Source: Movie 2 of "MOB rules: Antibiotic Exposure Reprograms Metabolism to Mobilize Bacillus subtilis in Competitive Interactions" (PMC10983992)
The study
The authors expose B. subtilis on agar to a low, subinhibitory dose of the translation inhibitor chloramphenicol (Cm), which competing Streptomyces venezuelae can produce, and examine colony growth, gene expression and metabolism.

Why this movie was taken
It appears to go with the direct plating test, with no Streptomyces present. Two agar plates are shown side by side in ordinary colour photographs: left, labelled "no CM", without the drug; right, labelled "+CM", with chloramphenicol, 1 µM according to the matching figure (the inhibitory concentration is 16 µM). The strain is presumably wild-type NCIB 3610. In the paper's standard assay, 1.5 µL of culture is spotted on GYM7 medium with 1.5% agar. There is no fluorescent or luminescent marker. No clock or scale bar is seen in the frames supplied; frame interval and total duration are not stated.

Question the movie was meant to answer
How do size, shape and edge of a B. subtilis colony develop over time on agar with and without subinhibitory chloramphenicol?

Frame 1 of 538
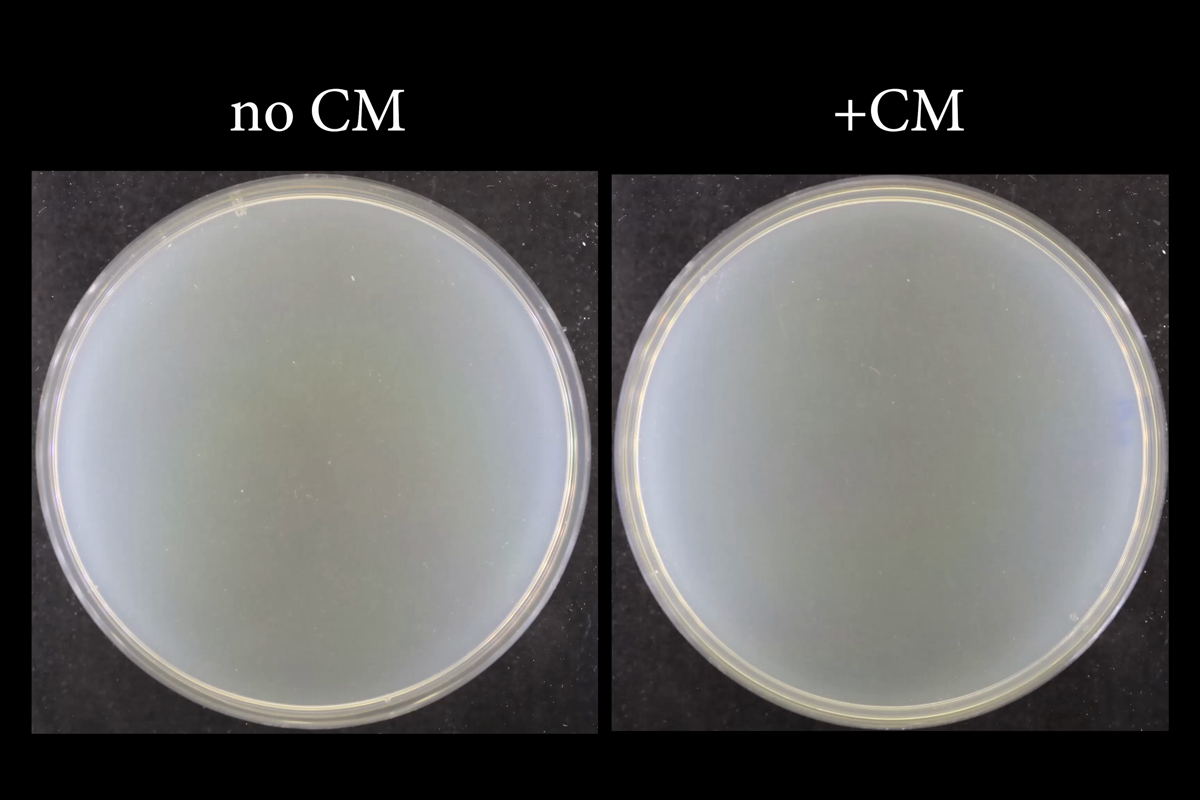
On each plate, *Bacillus subtilis* cells, presumably the wild-type NCIB 3610, should be sitting in a small inoculated spot on agar, but they have not yet built a visible colony. The surface is bare on both the drug-free and the chloramphenicol plate, so any founders are still too few, or too thinly layered, to scatter enough light. In other work, such cells grow and divide into a dense disc that feeds from the agar below. The colony edge then advances as dividing cells push outward. Secreted surfactin lowers surface tension, and exopolysaccharide draws in water and swells the matrix, so cells can also slide as a sheet without flagella. Flagellar swarming is usually hindered on agar as firm as 1.5%.

Chloramphenicol binds the large ribosomal subunit at the peptidyl transferase centre and stalls elongation. At about 1 µM, far below the inhibitory 16 µM, most translation should continue, so the drug may act partly as a stress signal. The experiment asks whether this mild stress merely slows expansion or changes how the colony spreads. Both plates start from the same blank state, so later differences in onset, size or edge can be compared, though one pair cannot show reproducibility.

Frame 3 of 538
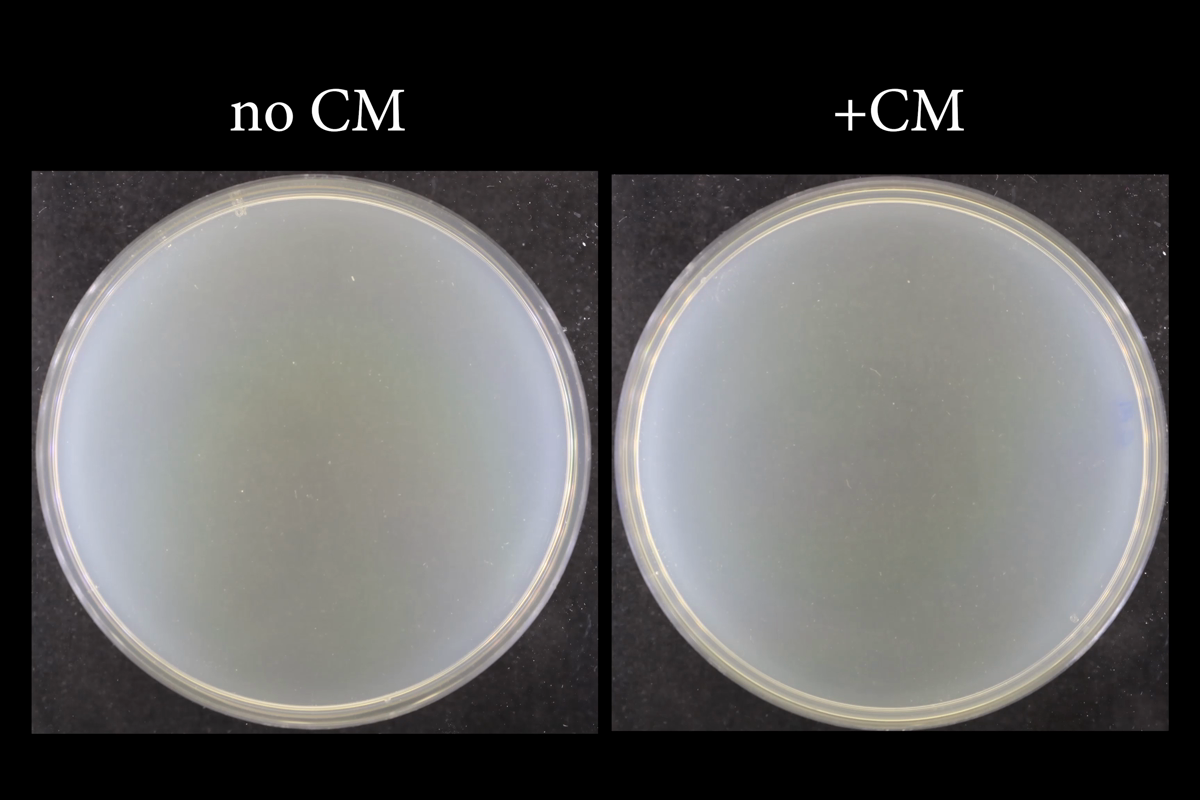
The *B. subtilis* founders still have not formed a visible colony on either plate; the agar stays clear with and without chloramphenicol, and the slight shifts in tone are no larger than lighting flicker. Bare agar does not mean idle cells. Plated bacteria usually pass through a lag, in which they rebuild ribosomes, take up nutrients and adjust their enzymes to the new medium before dividing steadily, and even several doublings could leave a layer too thin to scatter light visibly.

On the drug plate, chloramphenicol probably reaches the cells at once, because it is small and diffuses readily through agar and membranes. Cells with some ribosomes stalled might lengthen their lag or make more ribosomes to compensate, but this interval cannot show either. It says only that neither population has crossed the visibility threshold, so it gives no evidence yet of a drug effect on growth or spreading.

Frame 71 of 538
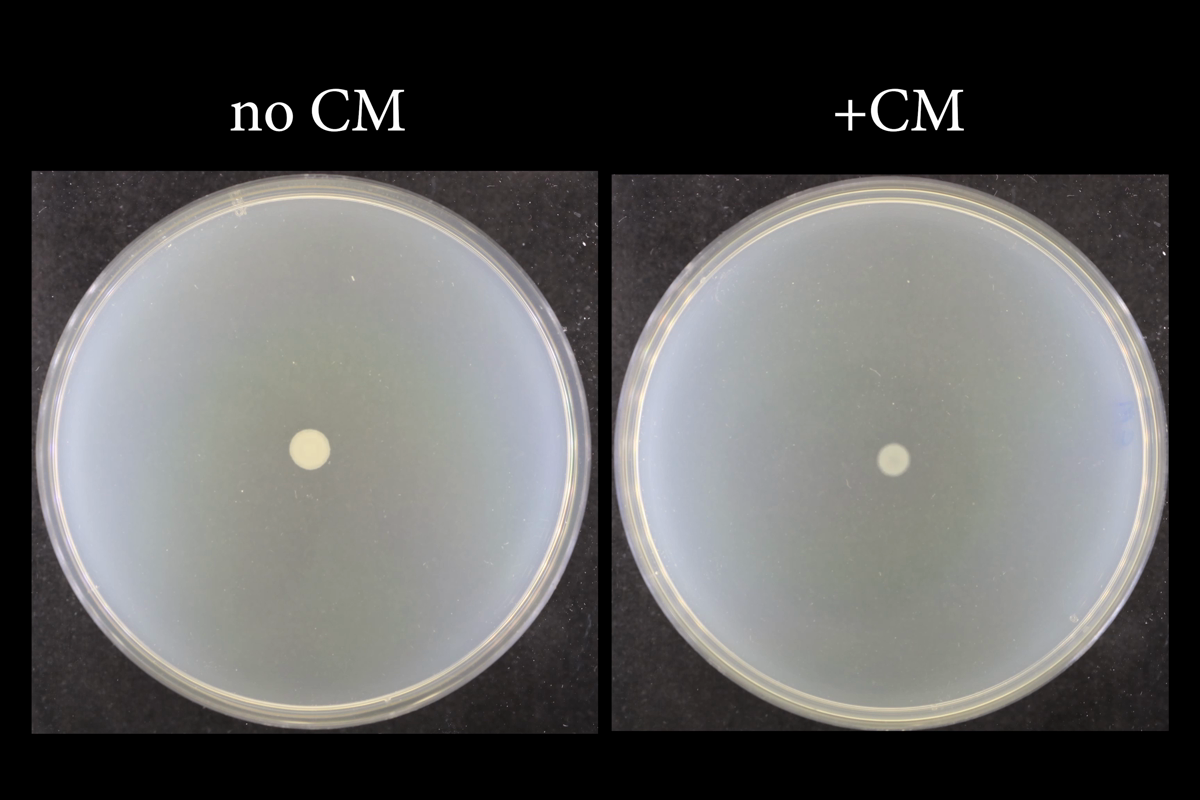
Both *B. subtilis* populations have now grown into visible colonies, and the chloramphenicol-treated one lags behind. Without drug, the founders appear by frame 26 as a faint disc with a slightly denser rim, probably cells left at the edge of the drying drop. They first thicken within that footprint, turning opaque by about frame 48, and only then does the round, smooth edge move outward, as expected if crowded, dividing cells push their neighbours over the agar.

The treated cells follow the same order but become visible only around frame 37, and at frame 71 their colony is still smaller and more translucent. The delay roughly doubles, from about 11 frames at first appearance to over 20, so a longer lag alone does not explain it. Stalled ribosomes probably slow protein synthesis and biomass gain too, although a sparser inoculum could contribute to the late start. So far the drug seems to slow colony growth without altering its shape; neither colony shows sliding or swarming.

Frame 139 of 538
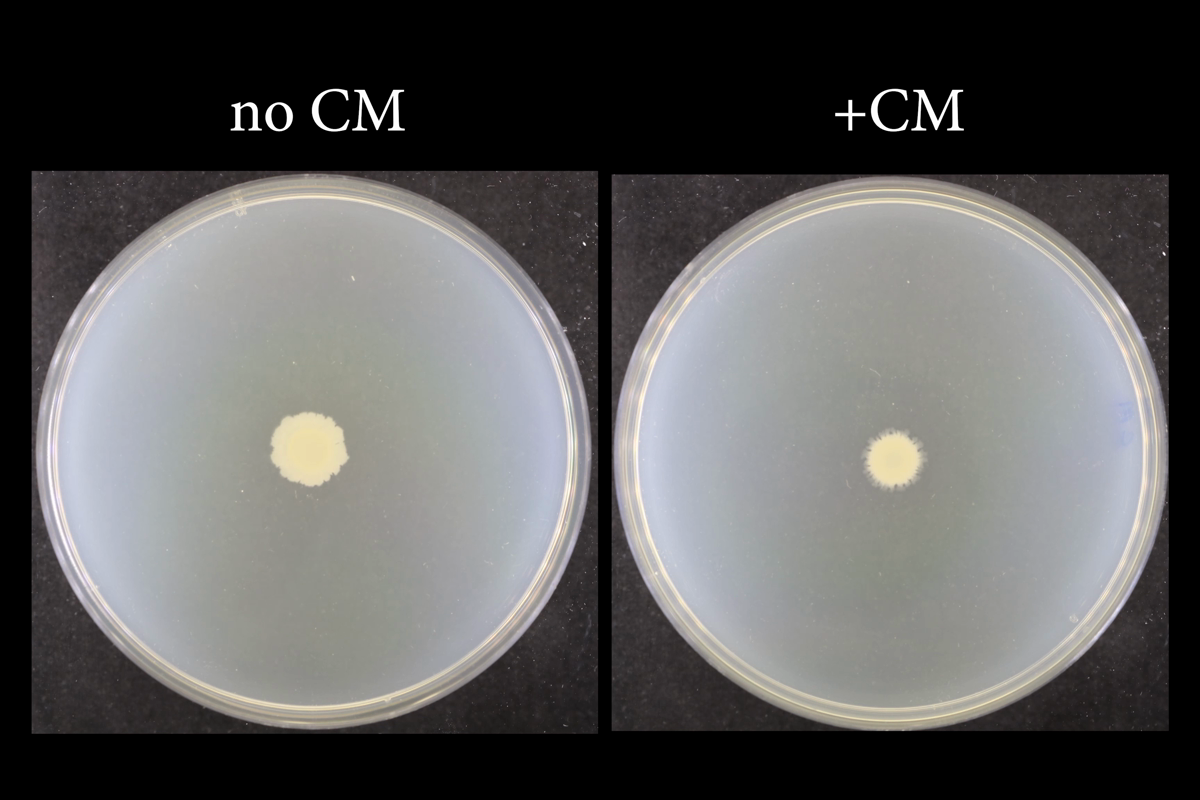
Both *B. subtilis* colonies have switched from smooth discs to faster expansion with uneven fronts. Without drug, the front becomes finely toothed by frames 94–105, then widens into opaque, rounded lobes. Some edge groups evidently move ahead of their neighbours. Such fronts can form when bulging cells reach fresher nutrients, or when surfactin and hydrated matrix help cell groups slide; this view cannot separate these causes. The untreated colony's leap between frames 129 and 130 is not a burst of growth: its whole rim steps outward in one frame, at similar rates before and after, while the treated colony advances smoothly. About 15 frames' worth of untreated growth was probably not recorded, so the untreated plate is older than its neighbour from here on.

The treated colony turns opaque by about frame 94, then grows a fringe of narrow, translucent projections around its dense core, clear by frame 139. At similar width, around frame 116, the untreated edge looked more opaque, so the drug may favour thinner spreading. The last note's statement that shape was unaltered no longer holds. The treated colony is smaller but still reaches the untreated colony's earlier widths about 20 frames late, so edge advance now seems to suffer less than early biomass gain.

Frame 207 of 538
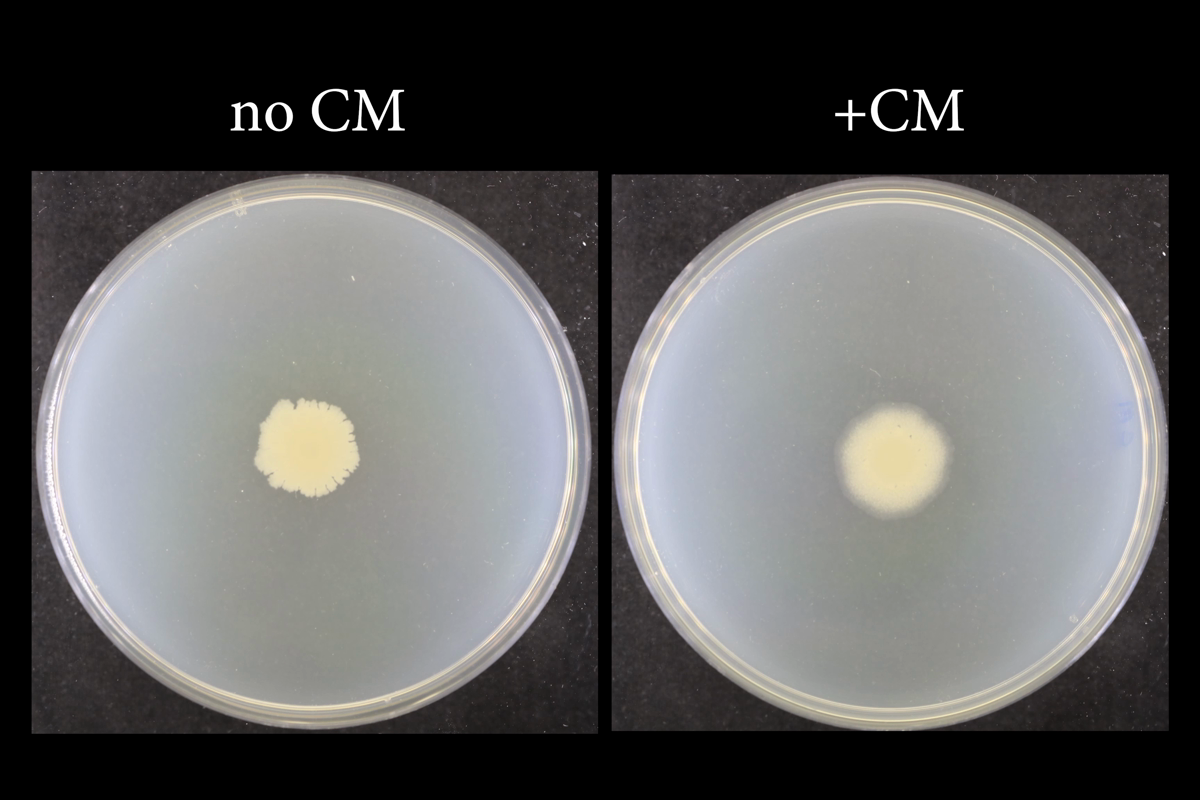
The chloramphenicol-treated *B. subtilis* now spread about twice as fast as the untreated cells and overtake them: their thin leading film becomes the wider by about frame 182, their opaque body by about frame 202. In true age the overtaking comes earlier still, if the untreated plate has indeed skipped about 15 frames of growth. The treated width nearly doubles, its front speeding up until about frame 173 and then holding its pace, while the untreated colony widens by about a third.

The treated cells also change how they advance. Their separate projections merge by about frame 173 into a nearly continuous translucent skirt, leaving a few small gaps behind, and the opaque core thickens outward after it. Cells thus spread thinly first and build up later, which fits sliding. This view does not show flagella or matrix, but in earlier work *S. venezuelae* mobilised cells lacking flagellin and not cells lacking surfactin or exopolysaccharide (PMC5821984). Untreated lobes remain opaque and divided by deepening clefts, perhaps because nutrients run low between them or the surface is less wetted. Mild ribosome inhibition probably redirects cells toward spreading; in the same work, cells that inactivate chloramphenicol did not slide.

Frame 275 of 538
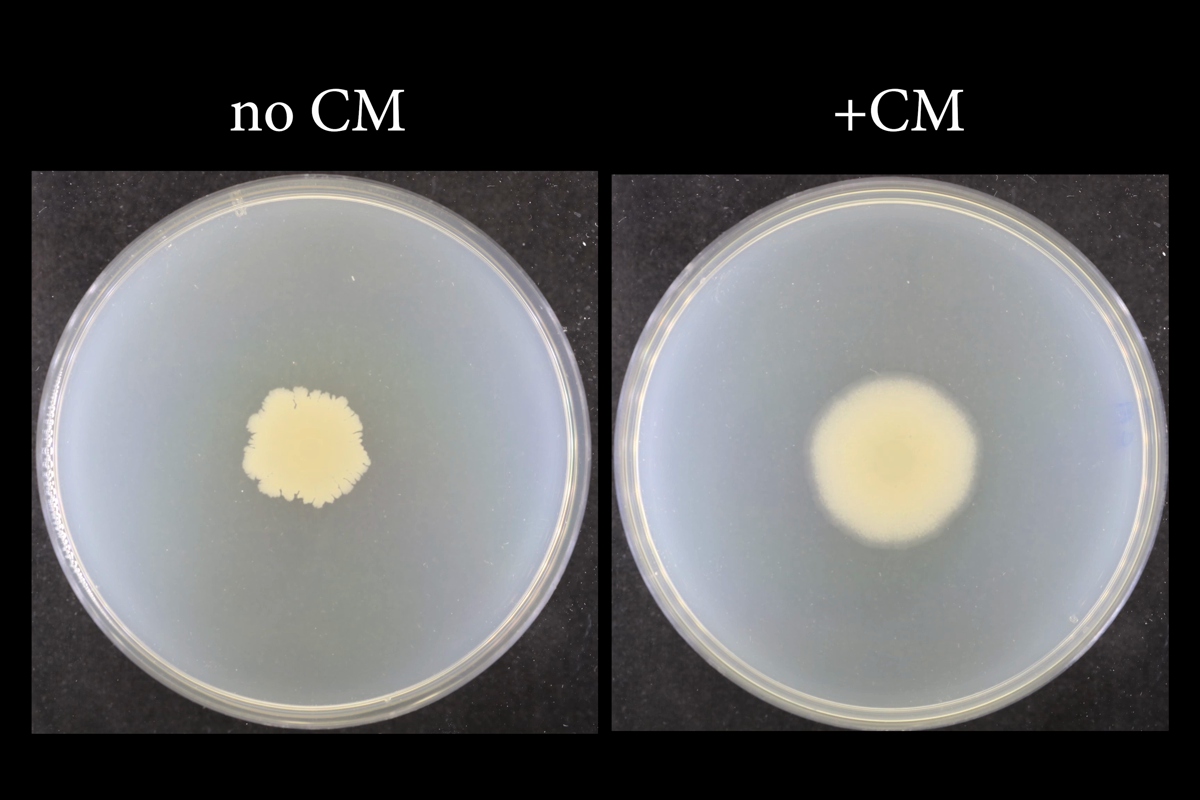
The chloramphenicol-treated *B. subtilis* sustain their outward spread, gaining about 50% in width at a nearly constant pace, against roughly 20% for the untreated cells. Their colony now covers about 1.9 times the untreated area. A steady front suggests that a rim of active cells keeps meeting fresh agar, with surfactin and matrix probably keeping it wet enough to slide over.

Behind this front, cells fill the early gaps and thicken, so the body is opaque almost to its narrow, translucent, nearly circular edge. The drug therefore no longer visibly holds back filling-in, although opacity cannot measure biomass. The oldest treated cells form a duller central patch by about frames 264–275, perhaps through nutrient depletion, lysis, sporulation or thinning as material moves outward; photographs cannot distinguish these.

Untreated cells advance slowly as dense lobes and keep their clefts, so neighbouring groups still do not merge into a uniform front.

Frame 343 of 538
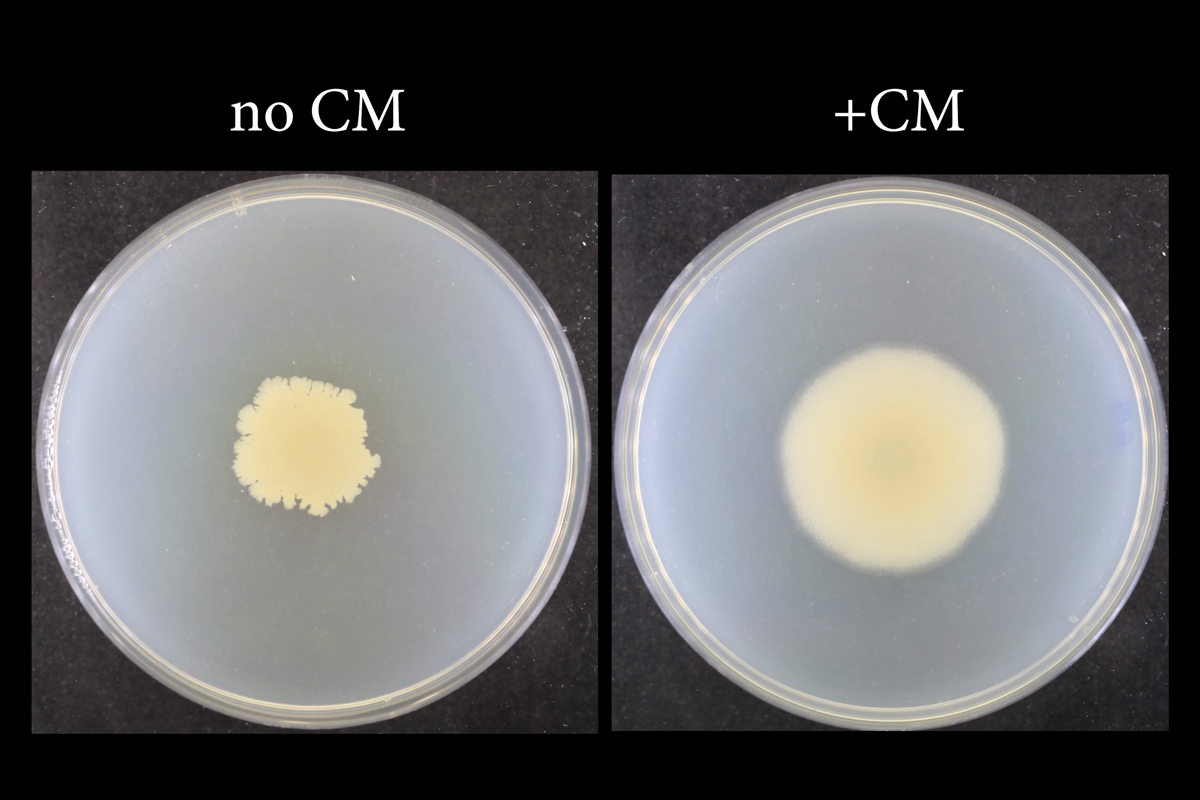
The chloramphenicol-treated *B. subtilis* keep sliding outward as one coherent sheet, gaining about a third in width against roughly 15% for the untreated cells, and now cover about 2.7 times their area. The treated front advances by nearly equal steps, close to its previous pace. If cells throughout the colony were dividing and pushing, the edge should speed up as the population enlarges; steady advance instead suggests that a rim of roughly fixed width drives it. A companion recording from this study supports a distinct active edge: there, the pyruvate dehydrogenase reporter of a sliding colony is brightest in a narrow ring at the front. That rim keeps entering fresh, drug-containing agar, so its cells probably remain mildly stressed while well fed.

Behind the rim, the treated cells form age zones: a pale, younger outer band, a deeper-toned dense zone, and the duller centre. The centre hardly widens while the edge moves away, so it probably marks the old founding region rather than material being carried outward.

Untreated groups compete unevenly: a few lobes outrun their neighbours and the clefts deepen, probably because advancing lobes take nutrients first and too little wetting lets neighbours merge.

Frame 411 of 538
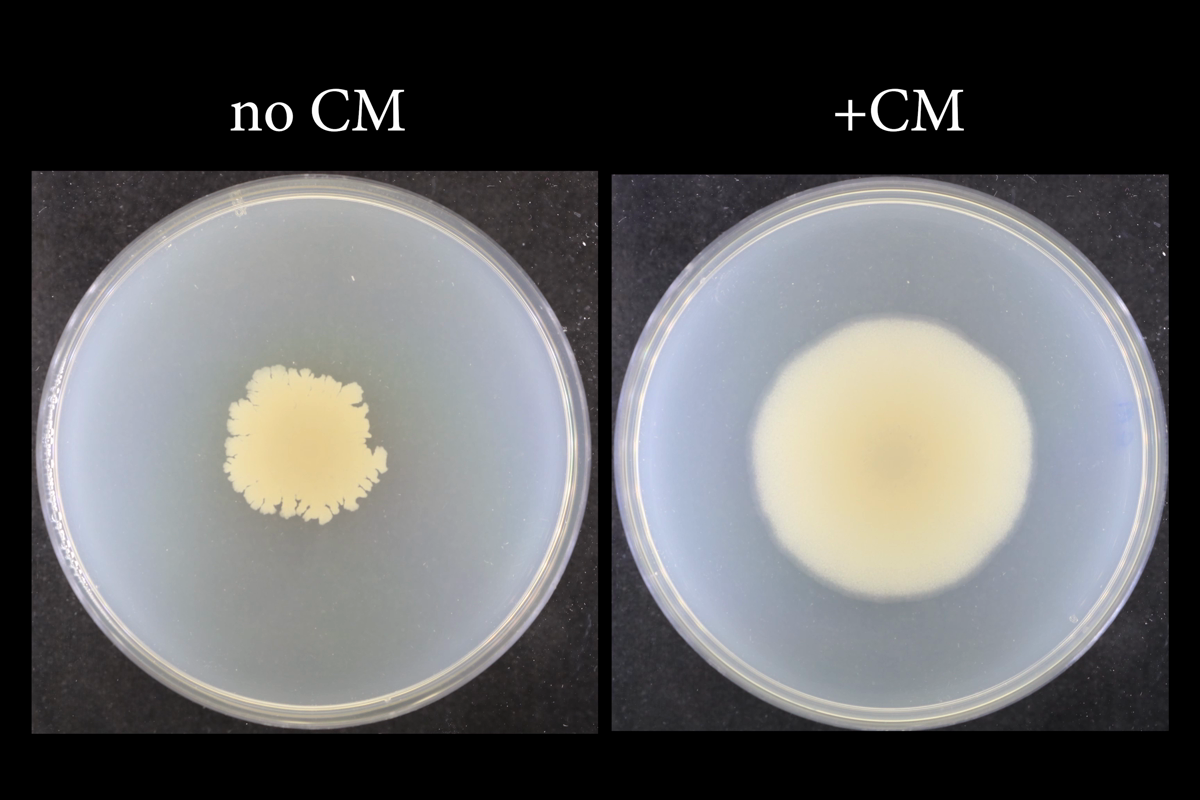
The chloramphenicol-treated *B. subtilis* keep spreading at nearly the pace of the last interval. Their colony gains about 24% in width in almost equal steps, against roughly 11% for untreated cells, and now covers about 3.3 times the area. The percentage falls only because the colony is larger, so neither nutrient shortage nor drying is visibly restraining the treated front yet. That front stays closed, with shallow flattened stretches but no clefts, as expected if a shared wet film lets lagging groups stay joined to their neighbours.

Behind the front, the deeper-toned zone widens, so more cells are probably passing from growth at the rim into crowded, nutrient-poor stationary life. The dull founding centre stays small, so its change is not spreading with the colony.

Untreated lobes slow and lengthen only slightly, keeping their clefts, although ample bare agar remains. Available space therefore does not limit them; poor movement over the surface, or local nutrient depletion, probably does.

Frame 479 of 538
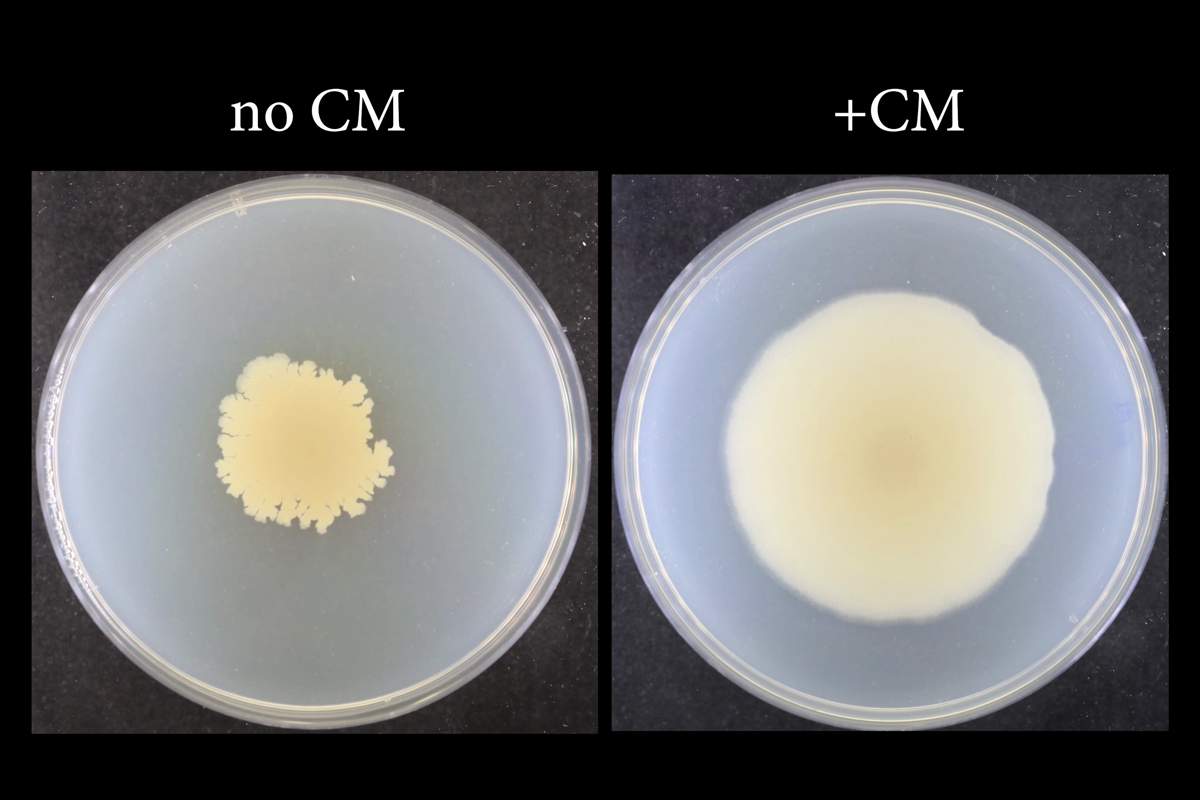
The chloramphenicol-treated *B. subtilis* begin to slow, and their shared front loses its uniformity along one side. The colony gains about 17% in width, roughly 14% slower per frame than before, against roughly 10% for untreated cells, and covers about 3.8 times their area. Most of its edge still advances as a smooth, soft rim, and the side away from the trouble barely slows. On the other side, however, the front has lost about a quarter to a third of its speed by the end of the interval. There a flattened stretch sharpens into a notch from about frame 456, and shallow bulges form beside it with a crisper border. Neighbouring groups on that side no longer advance together, perhaps because the film is drying, nutrients are uneven, or a variant lineage has reached the edge; the photographs cannot separate these. The drug therefore favours coherent spreading without guaranteeing it.

Untreated lobes add nearly as much width as in the last interval. Their edge cells evidently still grow, which weakens nutrient exhaustion as the main limit and leaves poor surface movement more likely.

